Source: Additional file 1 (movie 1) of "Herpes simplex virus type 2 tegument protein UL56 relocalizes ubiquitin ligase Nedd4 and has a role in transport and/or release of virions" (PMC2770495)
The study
The authors use live-cell imaging and immunofluorescence to examine where UL56, a viral tegument protein, and Nedd4, an E3 ubiquitin ligase of the host cell, are found in cells, and they compare the growth of wild-type and UL56-deficient virus.

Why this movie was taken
It records Nedd4 expressed without the viral protein, as a baseline for the movies and images with UL56. Vero cells (African green monkey kidney) were transiently transfected with a plasmid for Nedd4 tagged with EGFP at its carboxyl terminus (green) and filmed live by confocal microscopy 48 h later. The cells are not infected. There is one panel and one channel; nothing else is labelled. 120 frames were taken, one every 1.58 s, about 3 min in all; playback is ×20 real time. No scale is given for the movie.

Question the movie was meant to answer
How is Nedd4-EGFP distributed in living cells when expressed alone, and does its distribution change or move over time?

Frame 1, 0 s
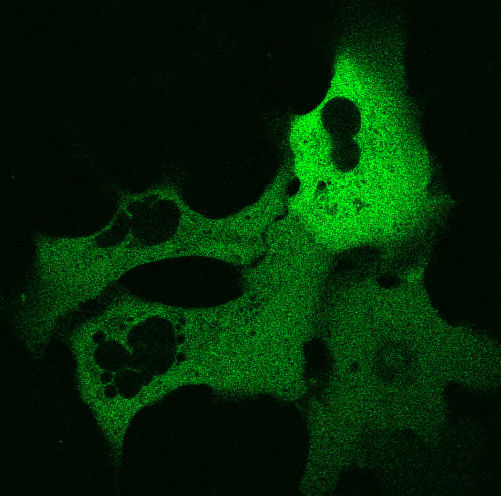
Nedd4 is a HECT-type ubiquitin ligase. From other work, its C2 domain can bind membrane lipids, its WW domains grip PPxY motifs in substrates and adaptors, and its HECT domain transfers ubiquitin, often marking membrane proteins for endocytosis and sorting. UL56 carries PPxY motifs, so it could plausibly recruit Nedd4. This movie asks where the ligase sits, and whether it moves, when no viral protein is there to bind it.

In these uninfected Vero cells, Nedd4-EGFP fills the cytoplasm diffusely, as expected for a mostly soluble pool. It shows no scattered bright puncta, perinuclear cluster or general plasma-membrane rim, though a minor membrane-bound fraction could be hidden under the cytosolic signal, and much of the fine grain is probably detector noise. Two local exceptions stand out: a patch at the margin of the dim cell beneath the brightest one is brighter than that cell's cytoplasm, and one small bright body, perhaps an aggregate or debris, sits in the thin outer edge of another dim cell. One cell expresses far more than its neighbours, as is usual in transient transfection, yet the pattern is similar in both.

The large, lobed dark compartments are probably nuclei that exclude the fusion, which at roughly 130–150 kDa is too big to diffuse readily through nuclear pores; Nedd4 is also known to be exported. Without a DNA stain, some lobes could be vacuoles. The smaller dark holes, clustered around the lobed compartment in one dimmer cell, are probably vacuoles or other organelles the protein cannot enter, or possibly micronuclei.

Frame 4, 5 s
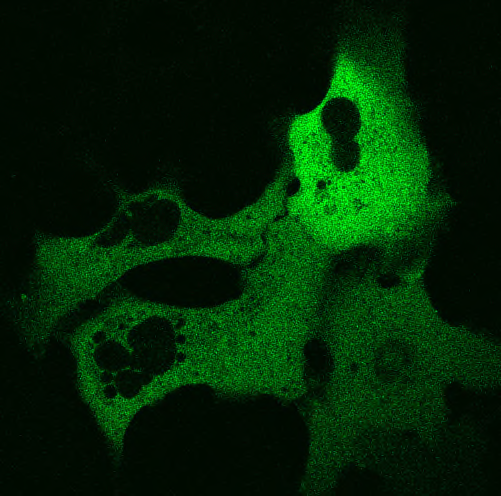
Nedd4-EGFP stays in its diffuse cytoplasmic distribution over these 5 s. No puncta form, no rim appears at the plasma membrane, and the large lobed compartments still exclude the fusion in both the strongly and weakly expressing cells. This steadiness does not mean the ligase is immobile. Soluble proteins of this size typically cross micrometres of cytoplasm within seconds, so an evenly mixed pool looks unchanged while its molecules keep exchanging. Tracking that movement would need photobleaching or a similar perturbation.

The small excluded bodies below the lobed compartment of the brightest cell keep their places, and their outlines vary only slightly from frame to frame. They are probably vesicles or vacuoles jostling in the cytoplasm, but noise and slight focus changes could account for much of this. Five seconds is also too short to judge slow nuclear import and export.

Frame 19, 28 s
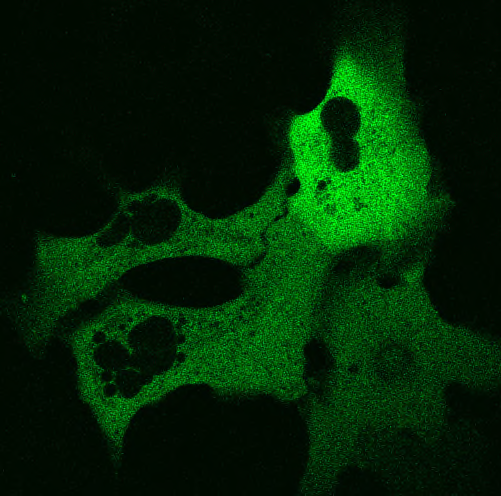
Nedd4-EGFP remains spread through the cytoplasm, while the organelles it cannot enter rearrange slightly within that pool. Below the lobed compartment of the brightest cell, the main excluded body keeps its place and keeps a smaller round neighbour against its upper edge. Beneath it lie mottled groups that are really clusters of several small excluded bodies. One cluster changes shape: it has a drooping arm in the first seconds and is more compact by about 20–28 s. These are probably endosomes, vacuoles or small mitochondria jostled by motors and cytoplasmic stirring, although bodies slipping out of the thin optical section could also account for the lost arm. Nedd4-EGFP forms no visible ring around them, so this gives no sign of strong recruitment to their membranes.

The larger lobes and the holes clustered around them in the dimmer cell hold their arrangement, and the lobes show no clear filling with the fusion. Any net nuclear entry over these 23 s is therefore too small to see, which fits exclusion by size or export but cannot separate the two.

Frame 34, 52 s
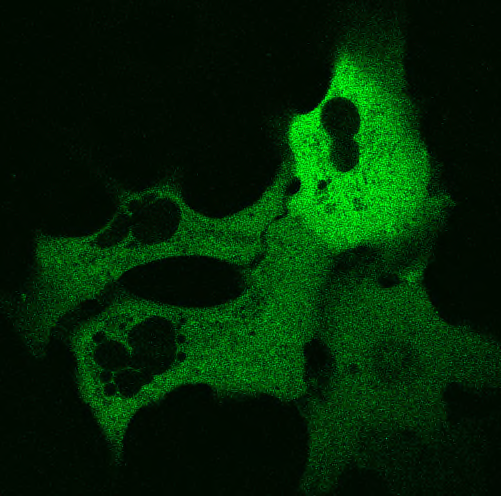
Nedd4-EGFP keeps its diffuse cytoplasmic distribution through 52 s, with no lasting new puncta, perinuclear cluster or general plasma-membrane rim, and the large lobes remain dark. In this baseline, the ligase does not visibly gather on internal membranes without UL56, though dim or brief assemblies could be lost in the bright soluble pool.

Below the lobed compartment of the brightest cell, the main excluded body and its round neighbour stay in place. The loose cluster beneath them parts into two groups by about 50 s, with cytoplasm between them, probably as small vesicles drift apart.

The brightest cell also begins to creep: its free margin beside the upper lobe edges outward, while the margin on the opposite side of the cell holds still. At the border of the dim cell beneath it, the bright patch brightens gently, reaching about 1.9 times that cell's general cytoplasm from 1.8 at the start, and the dark gap beside it narrows a little. Probably this edge is ruffling or thickening, putting more cytoplasm in the section. Recruitment of Nedd4 to that membrane is possible, but this needs a membrane or volume marker to test.

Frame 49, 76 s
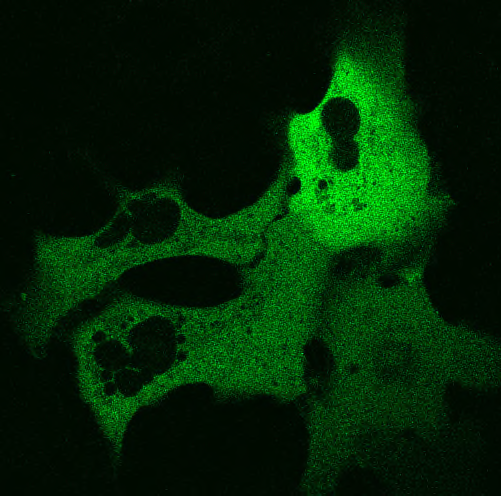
Nedd4-EGFP stays in its soluble, cytoplasm-wide pool while small organelles and cell margins shift slowly. In the brightest cell, the main excluded body holds its place with its round neighbour still against its upper edge, and the clusters of small bodies below change outline only modestly. These are probably vesicles jostling or moving short distances; their identities cannot be followed with certainty, so fusion or budding cannot be claimed. No bright coat of the ligase forms around them.

The free margin of the brightest cell beside the upper lobe keeps edging outward, so the cell is probably spreading slightly on that side. The bright patch on the dim cell's margin keeps growing in area and brightness, to about twice the general cytoplasm, so it is a slow local change and not a single step. Thickening or folding of the edge remains the simplest reading.

That dim cell also has a rounded zone whose outer part is about 40% darker than the cytoplasm around it, with a brighter centre. If this is its nucleus, cytoplasm above or below it is probably contributing signal, or exclusion may be weaker there than in the dark lobes of its neighbours.

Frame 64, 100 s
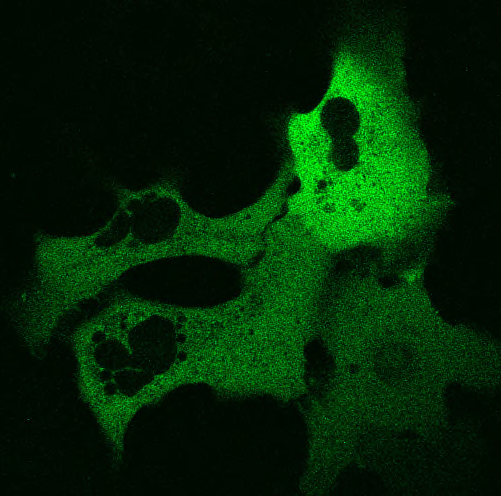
Nedd4-EGFP remains a diffuse cytoplasmic pool through 100 s, with no new puncta or coated organelles, while cell margins make small adjustments. Where the brightest cell meets its dimmer neighbours, the narrow gap below the rounded hole becomes darker and more continuous from about 80 s. The neighbouring margins are probably retracting or ruffling apart by a small amount. The ligase does not concentrate along the opening edges, so this gives no sign of recruitment there.

The free margin of the brightest cell beside the upper lobe stops advancing by about 95–100 s, after moving roughly a third of the main excluded body's width in all. The cytoplasm at one end of the large oval opening between the dimmer cells also begins to creep into it. These movements run in different directions at different borders, so they are cell motility and not drift of the field.

In the brightest cell, the main excluded body holds its place, and the cluster farther from it parts into two halves. More small excluded bodies appear below the lower lobe, while none gains a rim of Nedd4. In the dim cell beneath, the rounded zone remains a weakly excluding, probable nucleus.

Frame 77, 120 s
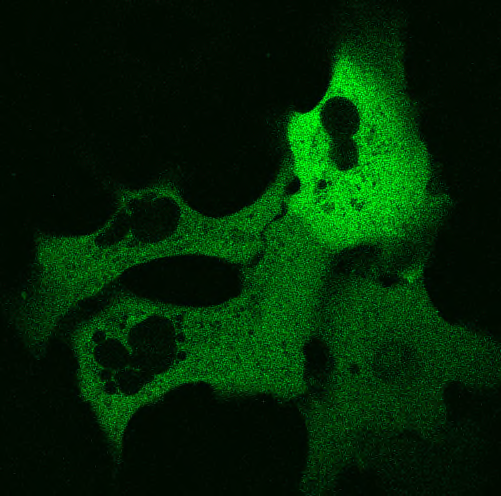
Nedd4-EGFP stays a diffuse cytosolic pool, while more of the organelles that exclude it lie in view below the lower lobe of the brightest cell. About ten distinct dark spots now occupy this region, against roughly six in the first minute, while the cytoplasm on the lobe's far flank shows somewhat fewer. The main excluded body stays put. The spots are probably mitochondria or vesicles, which a soluble protein outlines as gaps in its own signal. Redistribution within the cell or movement into the thin section fits better than new vacuoles, because the gain is local and the cell's thin extensions do not dim. No ring of the ligase marks any spot.

The gap between this cell and its dimmer neighbours stays open but does not clearly widen, so the loosening from about 80 s was a small adjustment, not ongoing separation. The dim cell's bright margin patch continues to enlarge and reaches about 2.2 times the general cytoplasm, while the small dark gap beside it narrows. The large lobes remain dark, so no net nuclear entry is visible after two minutes.

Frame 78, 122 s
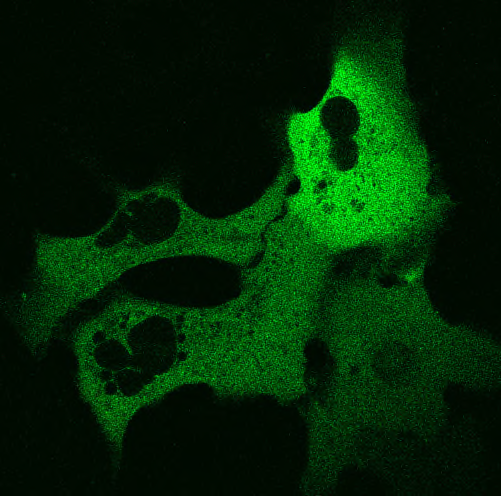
Nedd4-EGFP and the organelles it outlines show no real change in this single frame step. The small excluded spots in the brightest cell and in the dim cells keep the same arrangement just before and just after 122 s, to the degree seen at any other moment of the movie, and the apparent sharpening of individual spots and margins is within frame-to-frame noise. The whole field wobbles by less than half a pixel, which is too little to change which organelles are in section.

In the vacuolated dim cell, the lobes remain joined around a thin wedge of cytoplasm. This favours one lobulated nucleus, though vacuoles merging or lying against each other remain possible. The lobes stay dark and no organelle gains a rim of Nedd4, so the ligase shows no relocalisation. The steadiness over 1.6 s simply shows that these organelles move slowly on this timescale.

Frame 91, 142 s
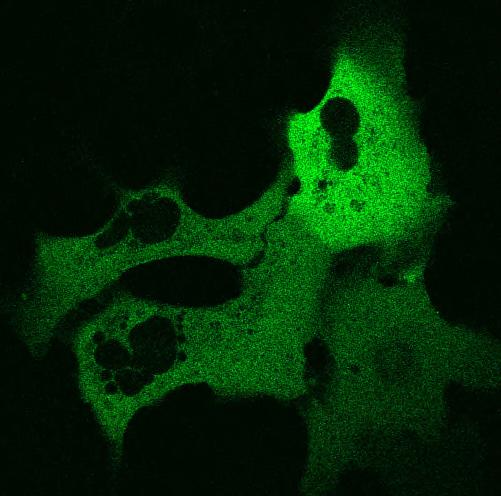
Nedd4-EGFP remains a diffuse cytosolic pool, and the small organelles it outlines keep shifting without drawing the ligase to their surfaces. In the brightest cell, the main excluded body and the clusters of small bodies below it hold their places, and the extra dark spots under the lower lobe are still there at 142 s, at about eleven. Their arrival was therefore lasting over this time, as expected if organelles had settled there, and not a brief pass through the section.

In the vacuolated dim cell, a thin strip of cytoplasm runs part-way between the lobes and ends freely, and it keeps this form throughout the interval. The lobes stay connected around its end, which favours one lobulated nucleus over a set of separate vacuoles, though merged vacuoles could look the same. That cell's outer margin has drawn inward slightly.

The gap along the brightest cell's dimmer neighbours stays continuous without steadily widening, so the margins seem to have settled. Nedd4 does not line them, and the large lobes stay dark. The bright margin patch of the other dim cell goes on enlarging slowly.

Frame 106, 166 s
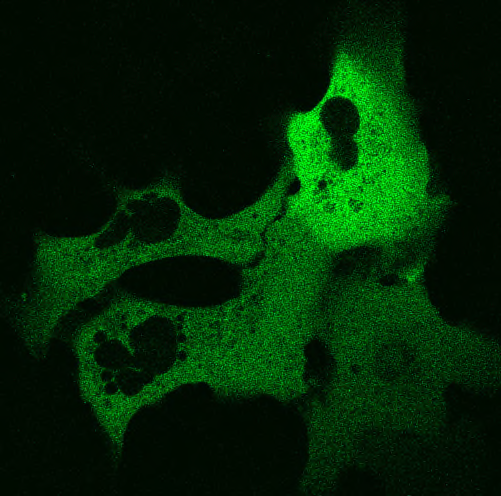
Nedd4-EGFP remains a diffuse cytosolic pool through 166 s, and the organelles within it shift slowly without gathering the ligase. In the brightest cell, the dark spots below the lower lobe persist at about ten, and the two clusters farther down still read as groups of several small bodies each, while the main excluded body and its round neighbour stay put. A stable number with slowly changing positions fits mitochondria or vesicles moving short distances, and gives no sign of continuing vacuole formation.

In the vacuolated dim cell, the lobes stay joined around the wedge and the free end of the strip, so a lobulated nucleus stays plausible, but only a DNA stain would settle it.

The margins are less quiet. The gap beside the brightest cell begins to fill in slightly along its middle stretch, probably as the neighbouring edges ease back together. The dim cell's bright patch has nearly doubled in area since the start, and the small dark gap beside it is about a third smaller, so that edge is probably still thickening or extending into the gap. The large lobes stay dark.

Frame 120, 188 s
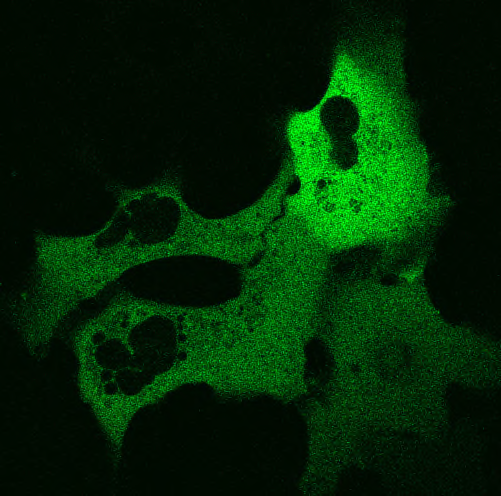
Nedd4-EGFP ends the three minutes as it began, a diffuse cytosolic pool with the large lobes dark, no new puncta and no coated organelles. The remaining motion belongs to the organelles and cell margins it outlines. In the brightest cell, the main excluded body stays put above its clusters. What can look like thin dark outlines there at 188 s are groups of small excluded bodies with cytoplasm between them. Beside the lower lobe, however, a short bent rod is joined by fainter dark edges into a ring-like outline over the last 10–15 s, perhaps a mitochondrion curling, although chance neighbours could give the same picture.

The middle of the gap beside the brightest cell continues to fill in gradually, so the margins are probably touching again. The oval opening between the dimmer cells has lost a few per cent of its length as cytoplasm creeps in at one end. The dim cell's bright patch holds most of its gain, at about 2.3 times the general cytoplasm.

Expressed alone, then, the ligase shows no visible relocalisation on this timescale. Molecular exchange, weak membrane binding and slow nuclear shuttling remain untested, and overexpression could mask a small localised fraction.

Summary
Nedd4 is a cytosolic ubiquitin ligase that, from other work, reaches membranes through its C2 domain and binds PPxY-containing partners through its WW domains. Expressed without UL56, Nedd4-EGFP fills the cytoplasm of strongly and weakly expressing cells at 0 s and still does at 188 s. The large lobed compartments, probably nuclei, stay dark, at about 6–14% of the cytoplasmic signal, consistent with the fusion's size, with nuclear export, or both. A related ligase behaves alike: NEDD4L with its C2 domain is as diffuse as EGFP alone until calcium rises (PMC2678989).

The visible changes belong to structures that the soluble pool outlines. In the brightest cell, the main excluded body and its round neighbour hold their places while clusters of small bodies below them change shape. Dark spots under the lower lobe rise from about six in the first minute to about ten by 120 s and stay. The cells also creep slightly: the brightest cell's free margin advances until about 100 s, and the gap beside its dimmer neighbours becomes more continuous from about 80 s, then partly fills from about 155 s. A bright margin patch in a dim cell, present from the start, nearly doubles in area.

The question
Nedd4-EGFP alone is distributed diffusely through the cytoplasm and largely excluded from the probable nuclei, with no scattered puncta, perinuclear cluster or general plasma-membrane rim; one small immobile bright body in a thin cell edge is the exception. The 0, 52, 100, 142 and 188 s frames show the same pattern, so the movie answers the distribution question clearly at this resolution, for a few cells. It answers the movement question partly. There is no overall relocalisation in three minutes; the one progressive local change, the growing margin patch, could simply be thicker cytoplasm. Exchange of molecules within the steady pool, slow nuclear shuttling and a minor membrane-bound fraction remain untested. The companion movies show only mRFP-UL56, in moving puncta, so an effect of UL56 on Nedd4 needs cells expressing both; the same group's later paper states that UL56 relocates Nedd4 mainly to the trans-Golgi network and partly to endosomes (PMC2922189).

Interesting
1. Several cells have lobed excluded compartments, and one is ringed by smaller holes (0–188 s). The lobes stay joined in the section throughout, which favours lobulated nuclei with micronuclei, but vacuoles, perhaps caused by transfection or excess Nedd4, are possible. I am sure of the exclusion, unsure of the identity. A DNA stain and a lamin or LAMP1 marker would identify them; EGFP-alone and catalytically inactive Nedd4 controls would test the cause.

2. Small excluded bodies in the brightest cell sit in persistent clusters, and one cluster parts into two halves by about 100 s. They could be grouped endosomes, lysosomes or lipid droplets. I am confident of the clusters, not of their identity. A faint ring-like outline beside the lower lobe in the last 10–15 s could be a curled mitochondrion or chance overlap, with low confidence. Endosome, LAMP1, lipid-droplet and mitochondrial markers with z-stacks would separate these.

3. The dim cell's bright margin patch grows from about 1.8 to 2.3 times its general cytoplasm while the dark gap beside it shrinks by about 40%. It could be a thickened, extending ruffle or local membrane recruitment through the C2 domain. The narrowing gap makes me favour thickness, with moderate confidence. Ratio imaging against a soluble red protein, plus a C2-deletion mutant, would test it.

